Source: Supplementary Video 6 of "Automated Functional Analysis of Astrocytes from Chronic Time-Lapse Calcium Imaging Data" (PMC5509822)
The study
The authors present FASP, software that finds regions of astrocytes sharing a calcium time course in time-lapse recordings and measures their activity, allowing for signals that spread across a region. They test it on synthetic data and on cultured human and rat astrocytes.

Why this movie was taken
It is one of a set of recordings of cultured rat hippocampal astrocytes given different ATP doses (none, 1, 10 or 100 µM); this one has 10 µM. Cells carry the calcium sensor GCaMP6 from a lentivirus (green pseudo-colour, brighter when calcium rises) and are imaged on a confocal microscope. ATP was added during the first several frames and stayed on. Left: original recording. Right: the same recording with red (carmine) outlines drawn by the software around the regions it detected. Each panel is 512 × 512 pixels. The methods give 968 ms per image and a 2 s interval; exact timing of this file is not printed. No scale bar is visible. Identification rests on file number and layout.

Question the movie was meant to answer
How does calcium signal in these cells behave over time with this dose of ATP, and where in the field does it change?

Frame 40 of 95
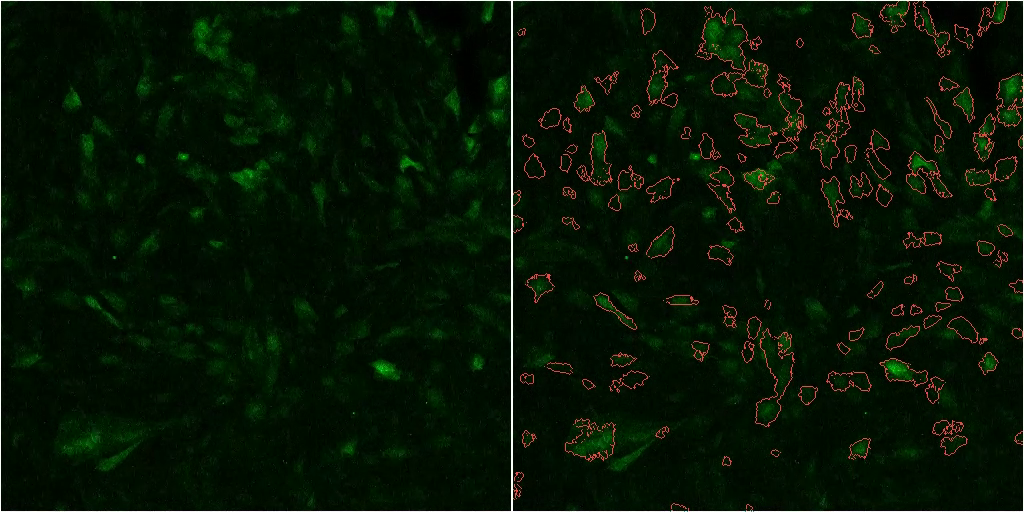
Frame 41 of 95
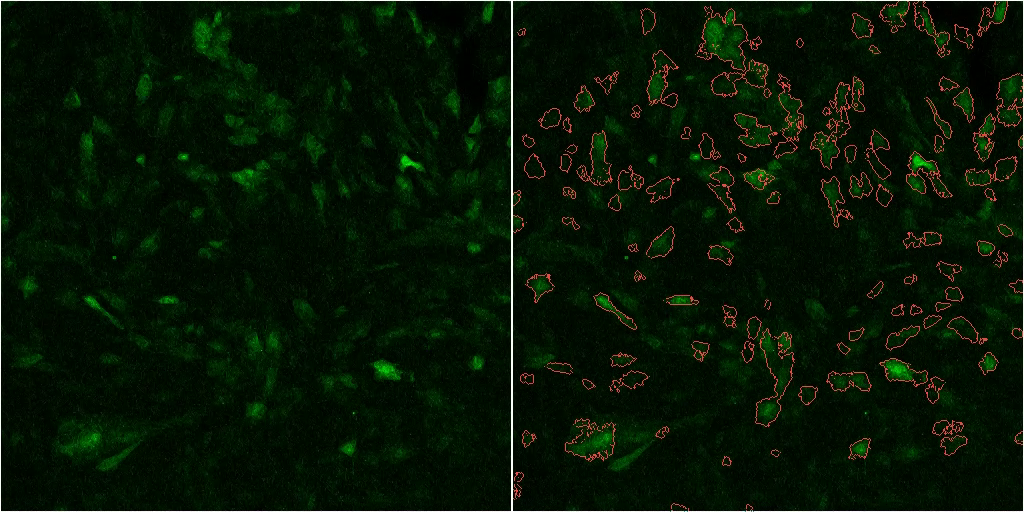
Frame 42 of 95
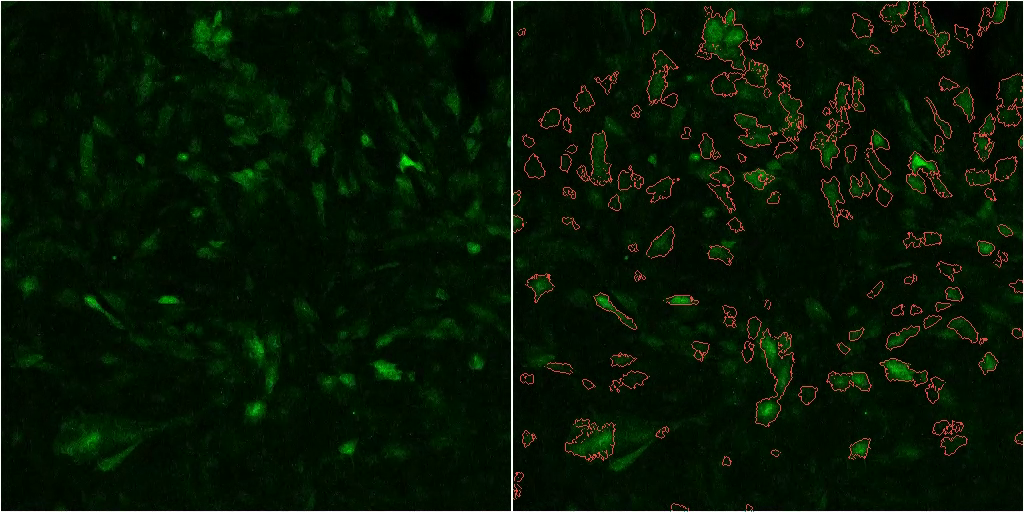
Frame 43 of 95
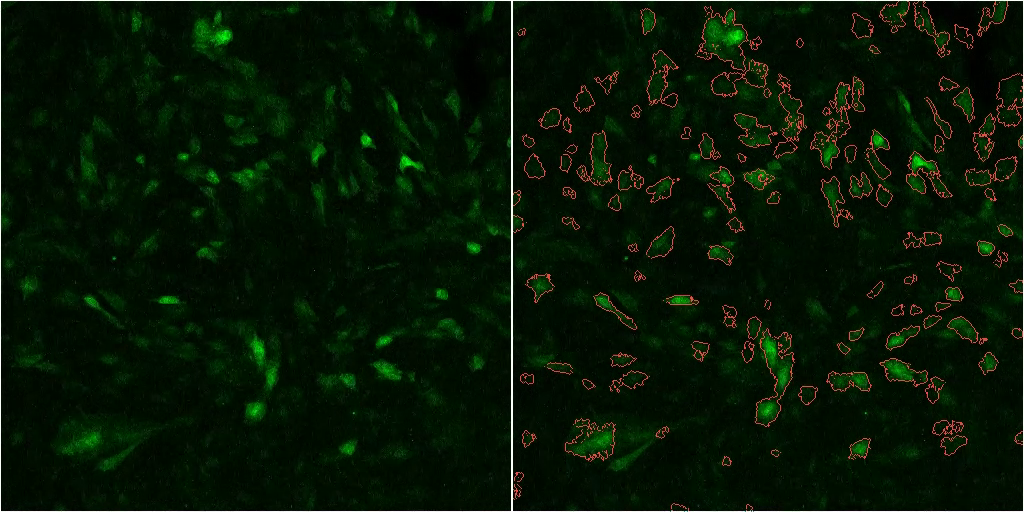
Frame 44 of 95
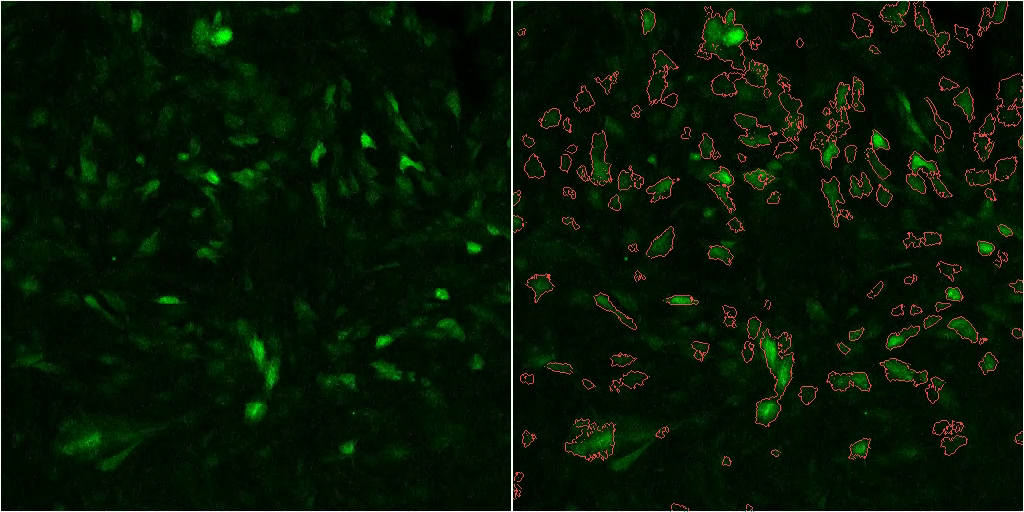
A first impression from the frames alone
Damped calcium oscillator whose interval stretches before and while its spikes shrink. The frame-by-frame notes give five strong spikes peaking near frames 41, 48, 55, 63 and 71, then weak ones near 81 and 93, so the intervals run 7, 7, 8, 8, 10 and 12 frames. The size falls abruptly between 71 and 81 instead of shrinking evenly, and the last weak rise was judged somewhat larger than the one before it. Dim neighbours do not follow. IP3-driven oscillators are known to slow as agonist drive falls. The abrupt loss of height suggests, as inference, that the cell crossed a threshold where full regenerative release fails and only partial release remains. One cell may therefore report the local decay of ATP or IP3 drive. The weak spikes are the least certain part, because video grain changes periodically in this file.

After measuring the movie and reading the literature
One astrocyte's calcium spikes slow, then abruptly weaken
In one of seven repeatedly spiking rat astrocytes in this ATP recording, calcium spikes came at ever longer intervals and then turned abruptly small, a kind of slowing or shrinking oscillation that the source paper already reports.

What could not be tested comes first. Nothing in these movies measures ATP, IP3, stores or receptors, and no perturbation was made, so the cause is open. The pattern was found in one cell of seven that spiked repeatedly, and it was picked by eye.

In that cell the timing is clear. It rests for 38 frames, then peaks at frames 41, 48, 55, 63, 71, 81 and 93. Timed at half-rise, each interval is longer than the last, from 6.2 to 12.9 frames. The two late spikes are real: they lie inside the same outline, and very few random positions in the field match them. Drift, saturation and repeated frames were not found.

Size is less simple than a steady damping. The upstroke from the preceding trough is 54, 52, 51, 59 and 60 units, then 11 and 19. The drop appears in every part of the cell, between 2- and 6-fold. However, the area under each spike already falls from 346 at the second to about 156 at the fourth and fifth, then to about 50, and the bottom of the cell gives uneven upstrokes. So the cell slows while upstrokes remain large, but it is not established that size and interval are controlled separately. The event at frame 81 is strongest in the lower part of the cell, which hints at incomplete spread; this is one event.

Elsewhere the full pattern does not repeat. At 100 µM, one of six repeating cells slows late, from 4 to 7 frames, though its early interval equals the video codec's 4-frame cycle. At 1 µM and without ATP no candidate matches, while the same detector recovers this cell's trace when added there. In the main movie another cell shrinks with unchanged intervals.

The first reader's idea, that the cell reports fading ATP or IP3 and crosses a threshold, remains possible. Store depletion, desensitisation or another slow feedback would look the same. The other cells' different behaviour gives no support for a shared decay, though cells may differ in sensitivity. The last spike being larger holds for the whole cell but not in its bottom quarter.

The source paper already names ATP oscillations 'of decreasing frequency or decreasing amplitude' and plots examples from another sample. Bursts that diminish under persistent agonist are known in cultured astrocytes, and lengthening intervals after stimulus onset in other cells. What is left is a detail of one cell.

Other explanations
(a) Local decay of ATP or IP3 drive with a threshold for full release, the first reader's reading: about 20%. For: static bath; area per spike falls with time; frame 81 is strongest in part of the cell. Against: 6 of 7 repeating cells do not slow in order, and (429,40) shrinks with flat intervals 10, 8, 7, 8, 7. Flow, apyrase or ectonucleotidase inhibition cannot be tested here, nor was a model simulated.
(b) Chance ordering in an irregular spiker, picked because it looked orderly: about 10%. For: 1 of 7 here, 0 of 6 at 100 µM. Against: six intervals all in order.
(c) Overlapping cell or noise makes the late spikes: under 5%. They lie in the same outline; an exactly overlying cell cannot be excluded.
(d) Uneven timing or dropped frames: about 3%. 95 frames against a stated 100. Other cells' intervals do not stretch together.
(e) Bleaching, focus, drift, saturation or repeated frames: under 2%.

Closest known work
Nearest: PMC5509822 (source, opened): same preparation and agonist; reports and plots oscillations of decreasing frequency or decreasing amplitude. Left over: in one cell of this movie, slowing is already present while upstrokes are still large, and then a sudden drop.
PMC3201978 (opened, passages): cultured astrocytes under persistent ATP, glutamate or histamine, including 1, 10 and 100 µM; single spikes, bursts that diminish in amplitude, repetitive spikes or sustained rises. Same kind of response; an interval trend within a cell is not given in the passages read.
PMC10754692 (opened, passages): after stimulus onset intervals gradually increase and amplitude gradually decreases in many cell types; model fitted to HEK cells. Same slowing; differs in cell type and in gradual amplitude loss.
PMC5646906 (opened, passages): HEK cells under constant stimulus, heterogeneous timing and decreasing peak amplitude.
PMC12373179 (opened, passages): HEK cells, spike amplitude linked to recovery from feedback.
PMC7253181 (not opened, abstract only): partial store depletion ends puffs.

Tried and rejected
Loose peak counting over the field: rejected, since it gave 40 and 23 small irregular candidates at 1 µM and without ATP. My first statement that spike size is flat until the drop: narrowed, because area per spike and some regions fall or vary earlier. My first statement that the 100 µM cell repeats the finding: narrowed to late slowing only. That cell at (179,232) is real, since a steady bright neighbour has a 4-frame modulation of about 1 unit against 14 in the cell, but its early 4-frame interval coincides with the codec cycle. Codec grain or noise as source of the late spikes: rejected. Edge seed (510,1): discarded as a background-subtraction mirror. One script stopped with an error after printing the numbers used.

